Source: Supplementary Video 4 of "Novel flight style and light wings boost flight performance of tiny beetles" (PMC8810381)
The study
The authors combine microscopy of body and wings, high-speed video and computer simulation of airflow to study how one of the smallest insects, the featherwing beetle Paratuposa placentis (body about 0.4 mm long, wing about 0.5 mm), flies. Its hindwings are bristled: a narrow blade with a fringe of setae. The elytra are the hardened forewings.

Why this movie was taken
It is raw footage of one wild-caught adult, individual PP12, one of four whose slow, near-hovering flight was reconstructed in detail. Beetles flew freely, untreated, in a closed 20 × 20 × 20 mm glass chamber at 22–26 °C. Left and right panels are synchronized views from two cameras at right angles to each other, both horizontal. Infrared (850 nm) lights opposite the cameras and one above the chamber; no stain or fluorescent marker, greyscale only. Recorded at 3,845 frames per second, 20 µs shutter; playback rate and any frame repeats are not stated, and no clock is printed. Scale bar 1 mm (left panel).

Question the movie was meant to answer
How do the wings, elytra and body move through successive wingbeats in free flight?

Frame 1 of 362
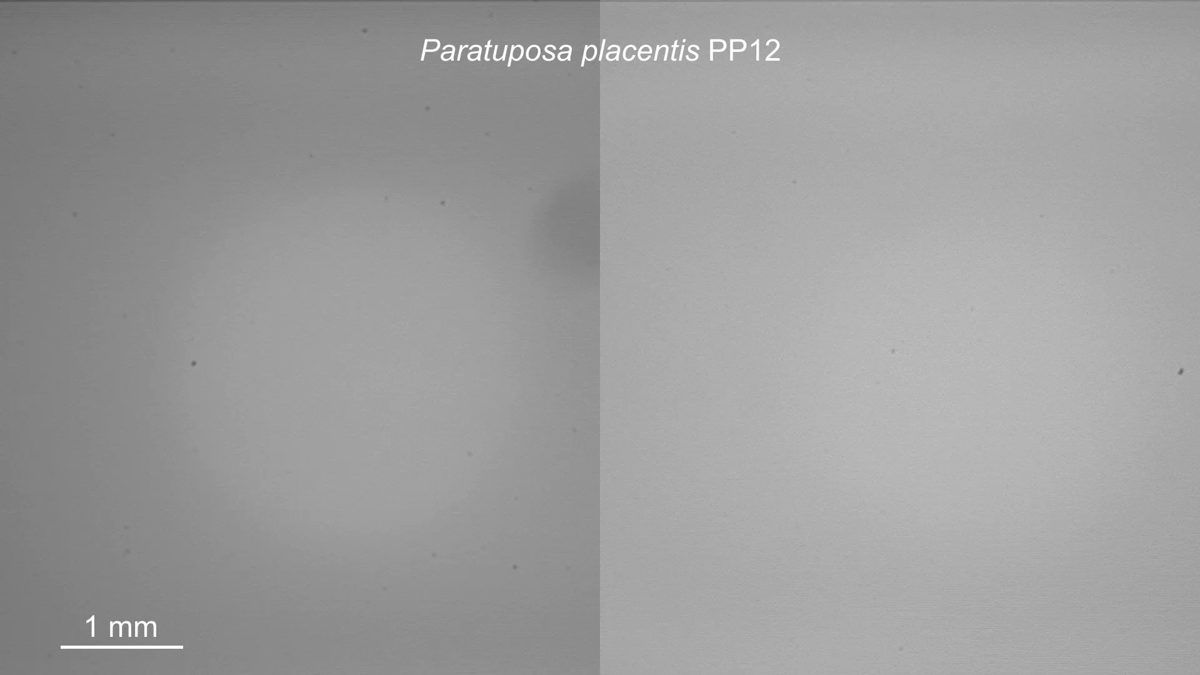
The beetle has not yet flown into the volume that both cameras keep in focus, so neither view shows a recognisable body, wing or elytron. Each view covers only about 5 mm of a 20 mm chamber, and a free-flying animal has to cross it by chance. The soft dark patch at the inner edge of the left view could be a beetle far out of focus or a mark on the chamber; its behaviour in later frames should tell. The sharp specks are far smaller than a 0.4 mm body and are probably dust.

In Paratuposa, thoracic muscles drive two hindwings, each a narrow blade fringed with setae, while the hardened elytra are held open at the wing bases. At this size air viscosity matters greatly. In other minute insects, little air leaks between closely spaced bristles, so a fringe can act almost like a membrane while weighing much less. Drag on the wings can also supply a large share of the weight support.

Two perpendicular views allow the wing path, wing pitch, elytron movement and body tilt to be reconstructed in three dimensions through each beat. The recording probes how these parts move together to keep so small a body aloft in slow flight.

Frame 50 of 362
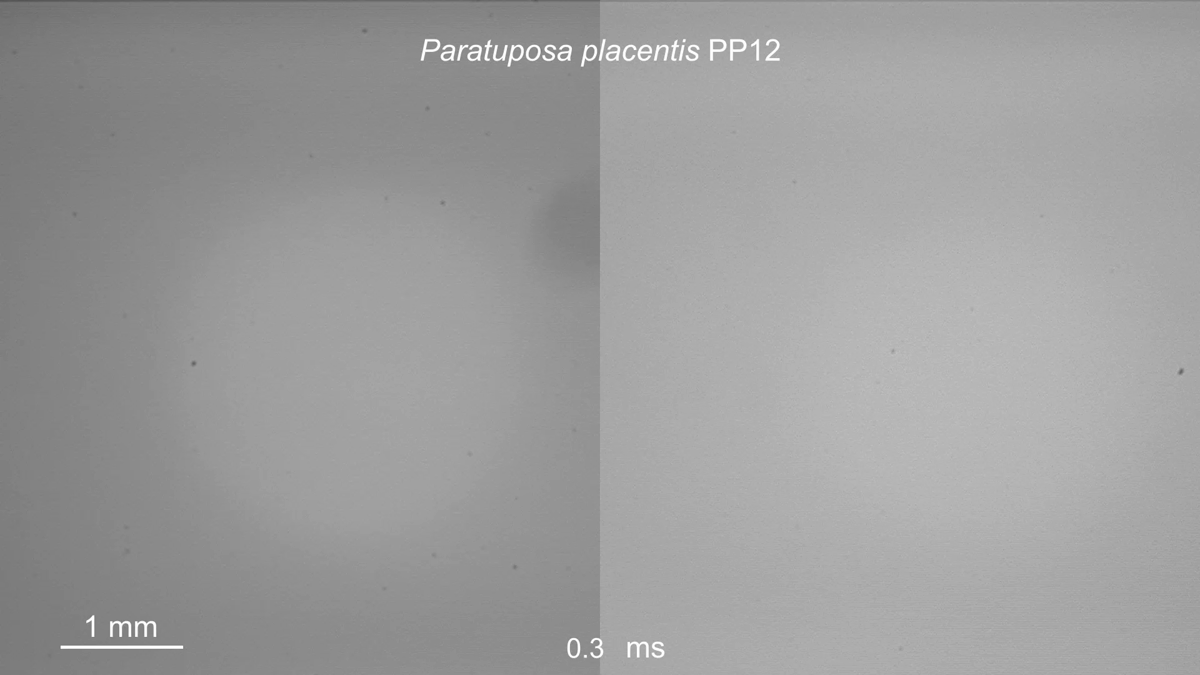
The beetle still cannot be recognised in either view, and nothing biological has visibly changed. The clock now printed in the movie reads 0.3 ms. One camera interval at 3,845 frames per second is 0.26 ms, so the movie has probably advanced by a single recorded image and the opening was held still.

That is very little time even for this insect. The hindwings of Paratuposa are known to beat at somewhat under 200 cycles per second, so one beat takes 5–6 ms and 0.3 ms covers only about a twentieth of it. A beetle drifting at a few centimetres per second would move about 0.01 mm, a small fraction of its body length.

The soft patch at the inner edge of the left view has therefore not been tested yet: its staying in place fits a defocused, slowly flying beetle as well as a fixed mark. The sharp specks also hold their positions, which is compatible with dust.

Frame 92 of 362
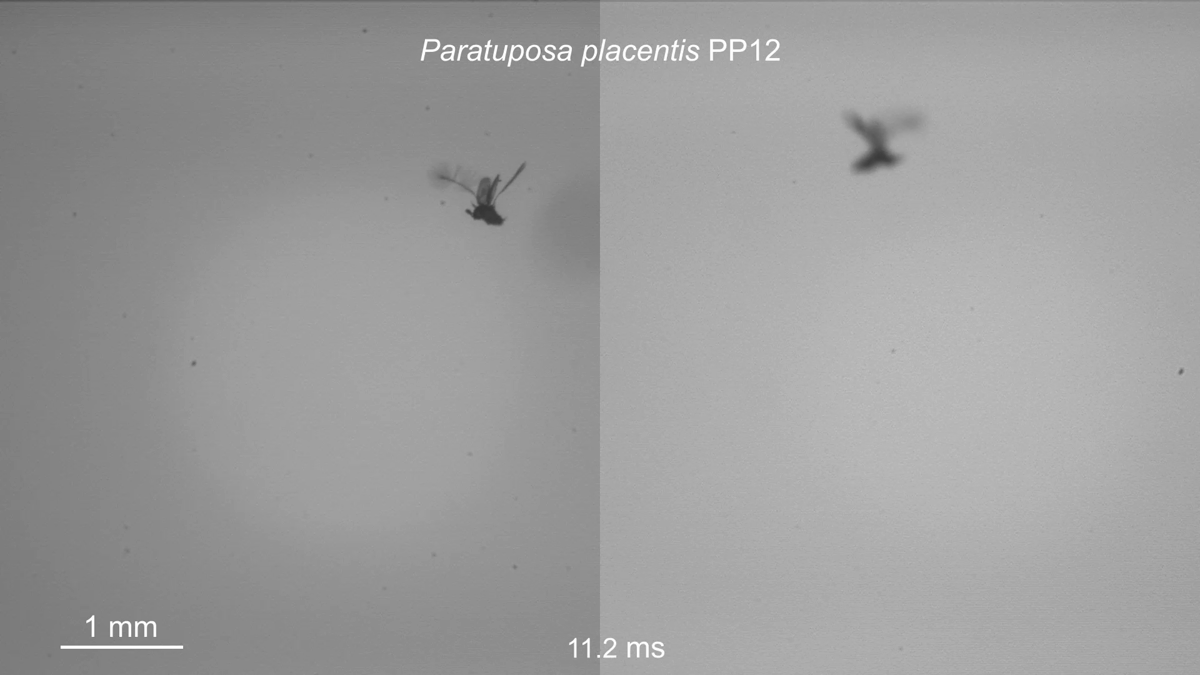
The beetle enters from above and parachutes almost straight down, holding its bristled wings still in a raised V with the elytra upright between them. No stroke takes place until about 11 ms: neither wing drops below the body at any moment from 2.1 ms on, although 9 ms is longer than one and a half beats at 5–6 ms each. Wing drag probably acts like the feathers of a shuttlecock, as viscous air passes only slowly between setae.

The body drops about 1.6 mm between 2.1 and 11.2 ms, with hardly any sideways drift. Its speed rises only from about 16 to 19 cm/s, whereas free fall would add about 9 cm/s, so drag is carrying roughly two thirds of the weight and the animal is nearing a steady fall.

It enters head-down, levels by about 9 ms and is tilting nose-up by 11 ms. The V narrows slightly and then, from about 10 ms, begins to spread; whether muscle or air moves the wings in this slow phase cannot be told.

The soft patch stays put while the beetle descends separately, so it is probably a fixed mark.

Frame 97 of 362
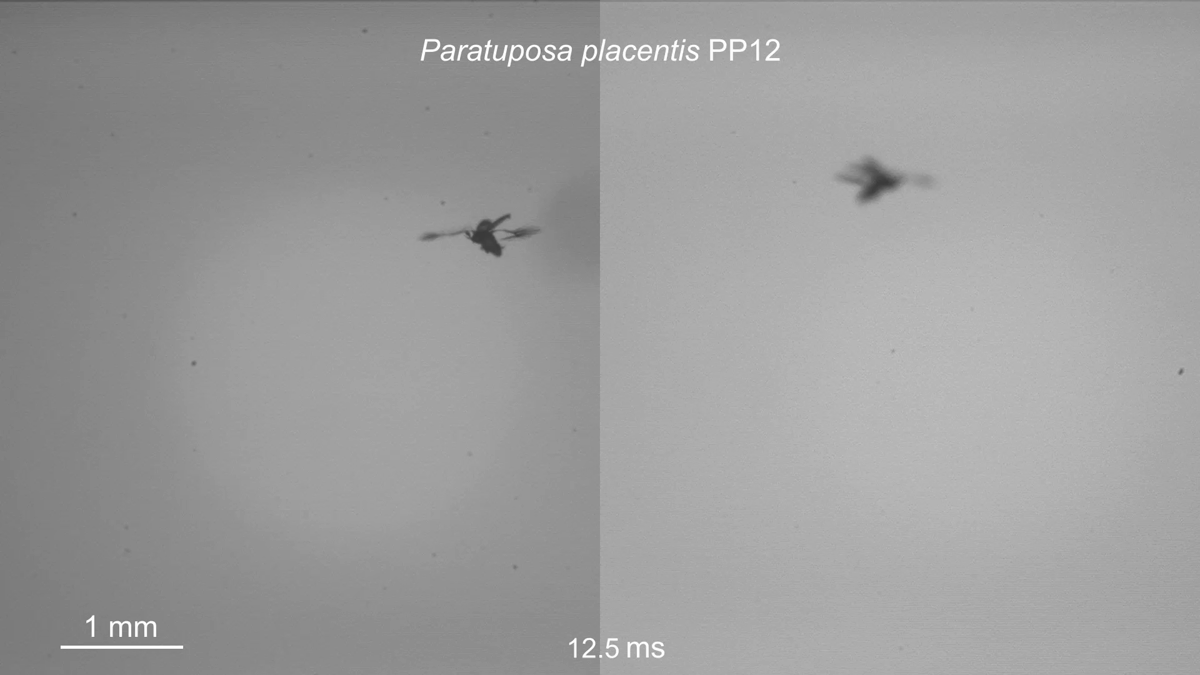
The beetle ends its parachuting and drives both hindwings down in a powered downstroke: over 1.3 ms they swing from a raised V to roughly level. Their tips fall about 0.5 mm while the body falls only 0.2 mm, so the wings move down relative to the body. Oncoming air would push passive wings up, so flight muscle must be pulling them down; after at least 9 ms without a beat, the flight motor has restarted.

The fringe of one wing, broad and faint when raised, now appears as a narrow dark streak, consistent with its flat face being turned against the downward motion. That orientation would give high drag, which here acts upward on the animal. Sinking continues at about 18–20 cm/s, so this first stroke has not yet visibly braked it.

The body axis steepens in both views, and the elytra swing from nearly upright to a lower angle. The body is probably pitching in reaction to the stroke; whether the elytra also move at their hinges is not yet clear.

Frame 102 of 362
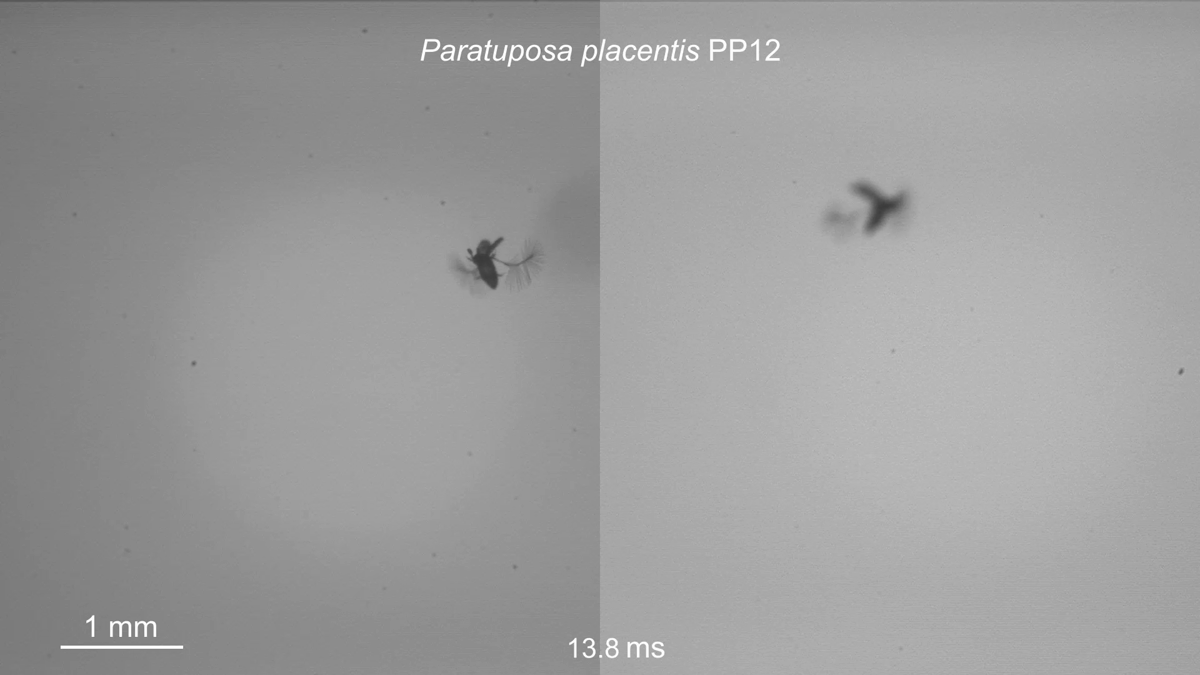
The beetle stops this first downstroke with the hindwings at its flanks, rather than carrying them round to the front of the head, then turns the blades over and begins to draw them toward its dorsal side. Until about 13.0 ms the wings still show as thin streaks spread to the sides; by 13.5 ms the fringes open into broad fans with separate setae, so the blades have rotated about their long axes. The tips first drop a little further, which may add some drag support, and by 13.8 ms one wing is curved with its outer part lifted and setae hanging beneath, as expected if it has begun to move upward edge-first. Such feathering would cut drag on the recovery, so less of the stroke's weight support is lost. Starting from rest, the beetle has thus made a shortened stroke.

Sinking continues at about 17–18 cm/s, so there is still no visible braking.

The abdomen steepens further while the elytra keep nearly the same tilt in the defocused view. The angle between them widens, suggesting that the elytra do move at their hinges, possibly counterbalancing body pitch.

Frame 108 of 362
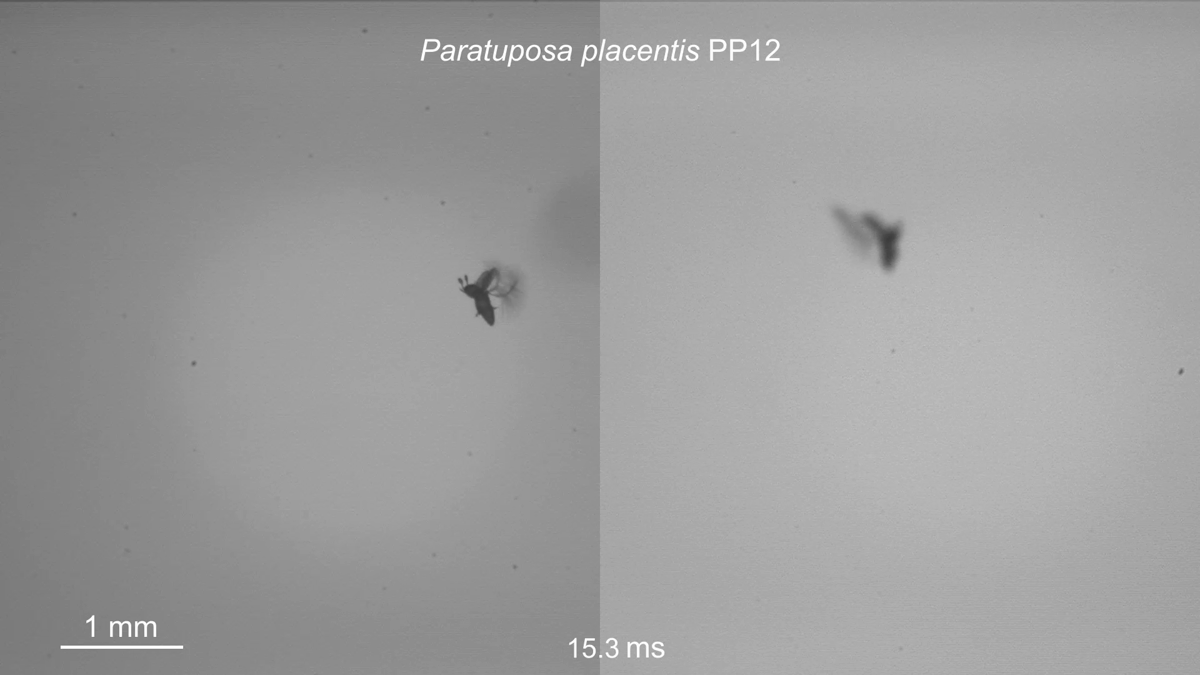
The beetle is carrying both hindwings up and back until they gather behind its body, between the raised elytra and the abdomen. The antennae mark the head on the opposite side, so this is the dorsal side. Most of the sweep occurs before 14.6 ms: one wing rises from about body level until it lies parallel to the elytra, and the other drops out of the spread silhouette. The wings then change position slowly, as expected near stroke reversal. Their images overlap, possibly an approach to a dorsal clap like that of other minute insects, but contact cannot be resolved. This gathering comes about 4 ms after the fast downstroke began, but the raised wings had been held still before it, so no beat period can be read yet.

Meanwhile the abdomen swings to nearly vertical and its angle to the elytra widens from roughly 90° to 140° in the defocused view. This strengthens the case for hinge movement, probably offsetting wing-driven pitching. Sinking continues at roughly 15–19 cm/s, so weight support still gives no visible braking.

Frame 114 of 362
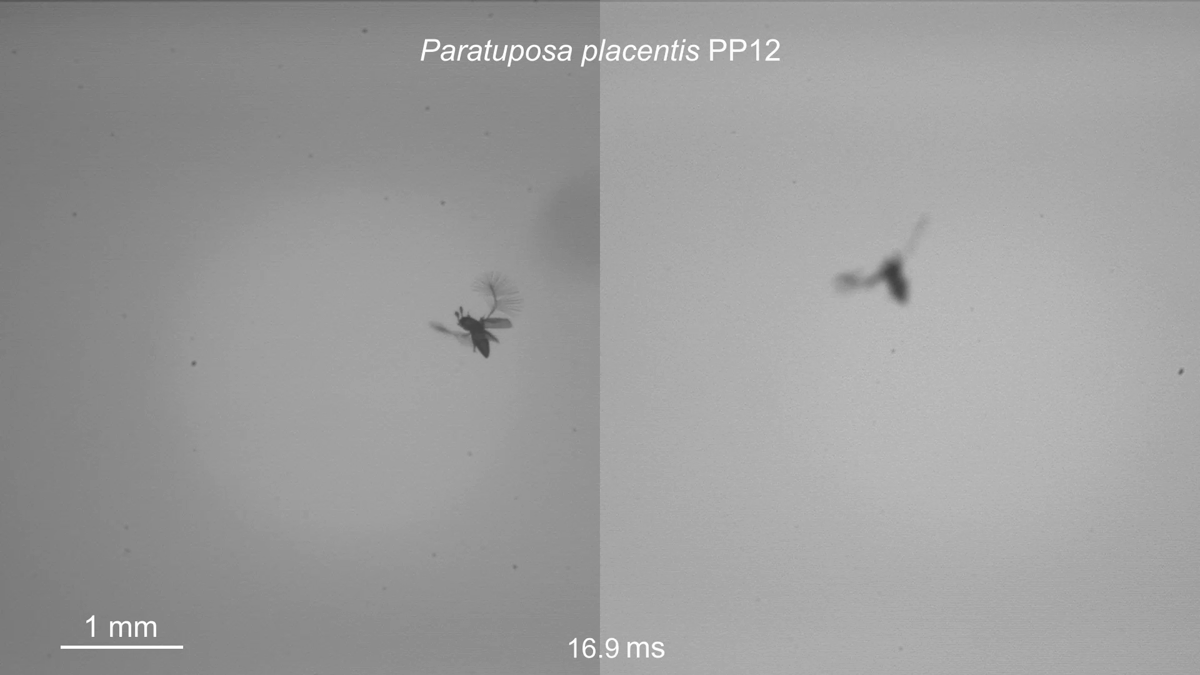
The beetle has passed dorsal reversal and is starting another downstroke by pulling its two hindwings apart. They stay gathered behind the body at 15.3–15.6 ms, their tips diverge at 15.9 ms, and by 16.9 ms one stands upright while the other reaches out past the head. The close approach and rapid opening strengthen the case for a clap-and-fling-like reversal, though contact remains unresolved. The upright wing shows a broad fan of separate setae in one view but a narrow streak in the other, as expected of a flat blade seen face-on and edge-on. Its lag behind the other may be partly perspective.

The elytra fold down from raised to nearly horizontal, reducing their angle to the abdomen, which tilts slightly away from vertical. This reverses the widening during the upstroke, so they probably move with each beat as counterweights that limit body pitching. Sinking continues at roughly 17–19 cm/s; this opening phase has not visibly braked it.

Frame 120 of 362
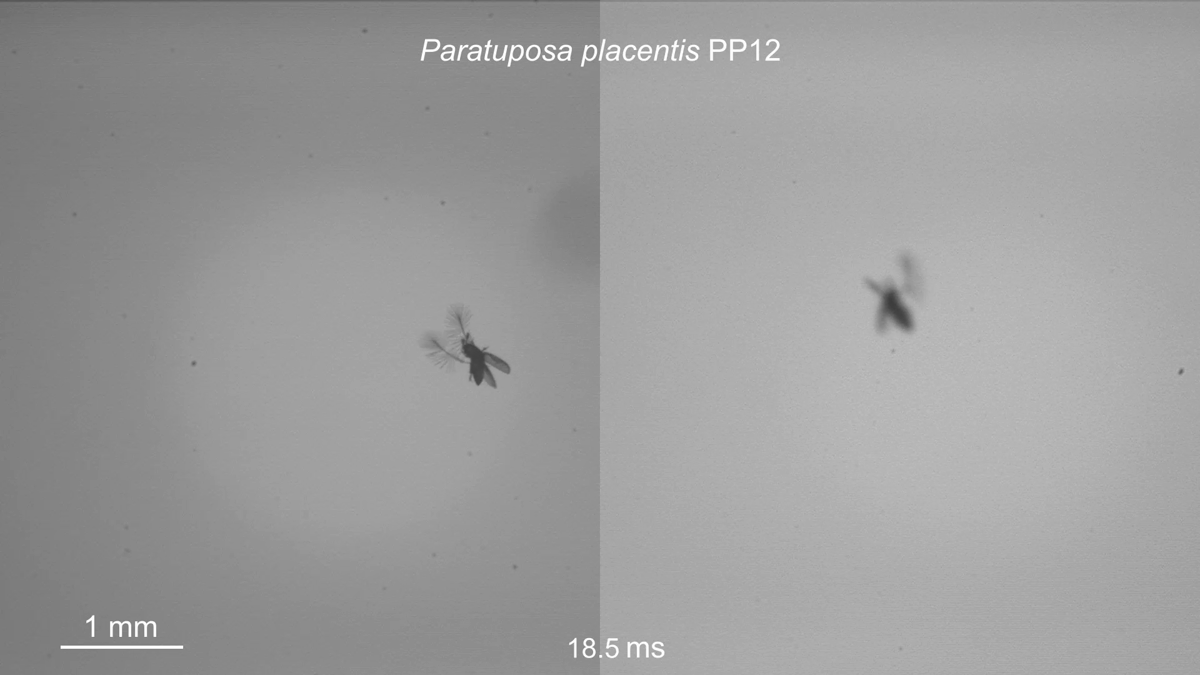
The beetle completes its first full-range downstroke and reverses both hindwings on the ventral side, in front of its body. The wings swing from the dorsal side out past the head, turn over at about 17.4–18.2 ms as narrow streaks open into fans, then begin to lift. This is the first ventral reversal of the flight, since the opening stroke turned back at the flanks; the beetle has now reached its full stroke range. The wings look adjacent in one view but stand well apart in the other, so the frames show no ventral clap here.

The elytra keep folding toward the abdomen until about 17.9 ms, turning opposite to the wings, while the abdomen swings ventrally (nose-up). Taking up part of the wings' rotational reaction would reduce body pitching, as the counterweight idea predicts; a hindwing may overlap the elytra in the defocused view, making their exact angle uncertain. Sinking is roughly 13–16 cm/s, perhaps the first modest braking.

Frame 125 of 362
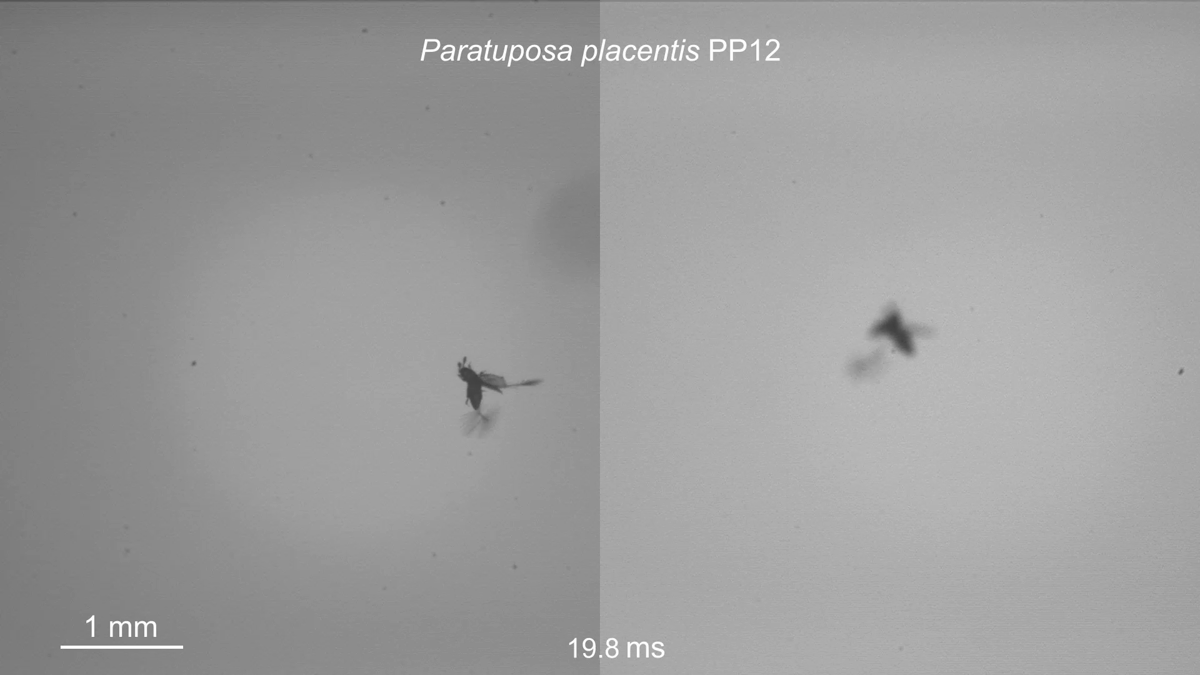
The beetle drives its hindwings through a second strong half-stroke, sweeping them from the head side down either flank toward the abdomen. They move little at first, then accelerate after about 18.7 ms: one passes level and ends beneath the abdomen, while the other reaches roughly level on the elytral side. Because the body is steeply nose-up, this return stroke moves the wings downward through the air. The narrow, roughly level streaks at 19.0–19.8 ms suggest broadside motion that generates upward drag, so the backward sweep is a power stroke too. In featherwing beetles generally, the cycle consists of two power strokes and two recovery strokes (PMC12403095). By 19.8 ms the lower wing shows a broad fan again, probably as it rotates toward reversal.

The elytra reopen, widening their angle to the abdomen from roughly 50° to 100° in the defocused view. They again turn opposite to the wings, supporting a role in limiting pitch. Sinking averages about 14–16 cm/s in both views, clearly less than the 17–19 cm/s before, so the restarted wings are now braking the fall.

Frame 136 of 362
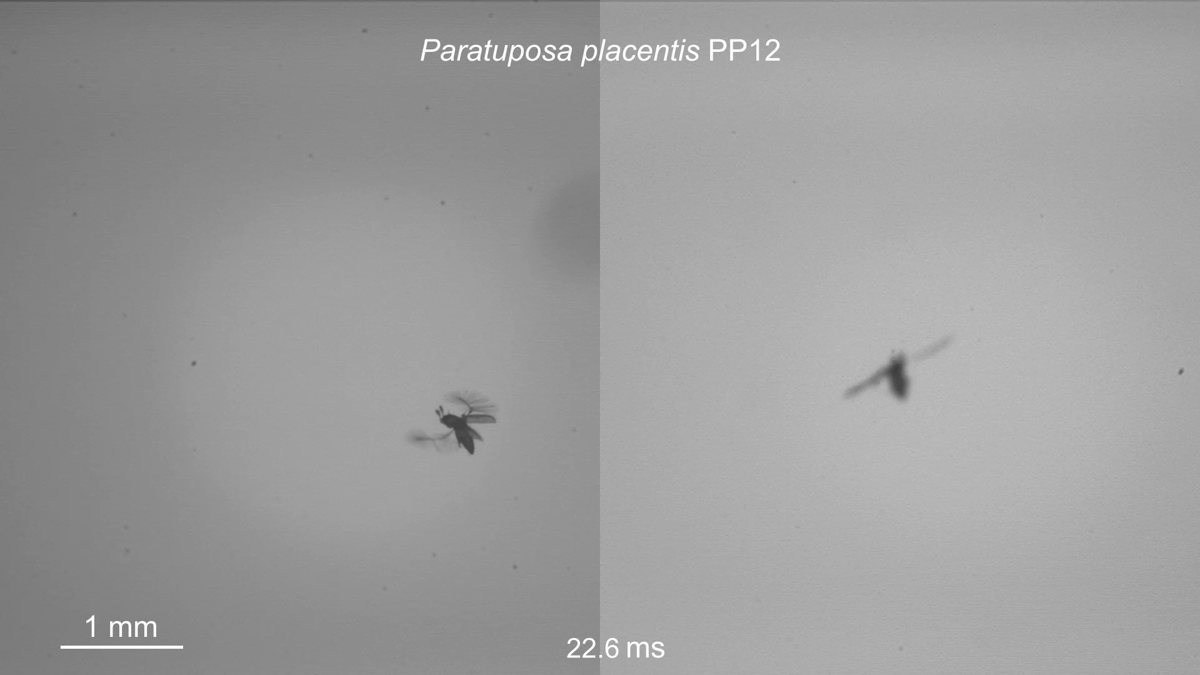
The beetle completes another dorsal reversal and launches a new downstroke, repeating the sequence seen one beat earlier. Its hindwings are gathered behind the body by 20.3 ms, rise together toward the elytra until 21.3 ms, then separate quickly from 21.6 ms. By 22.6 ms they stretch to opposite sides. Tip separation recurs about 5.7 ms after the last, or roughly 175 beats per second, the first full beat period this flight has shown. Wing contact remains unresolved, so this still supports a clap-and-fling-like reversal without proving one.

The elytra again open widely from the abdomen while the wings gather, then swing back as the wings part, although wing overlap obscures their final angle. Repetition on the wing cycle strengthens the counterweight interpretation.

Sinking averages about 13 cm/s in both views, down from 17–19 cm/s one beat earlier. Losing about 5 cm/s in one beat needs an average upward force approaching twice body weight, so this is strong braking. The gathered wings now stand out less far behind the body in one view than a beat ago, so the beetle is probably also turning about its vertical axis.

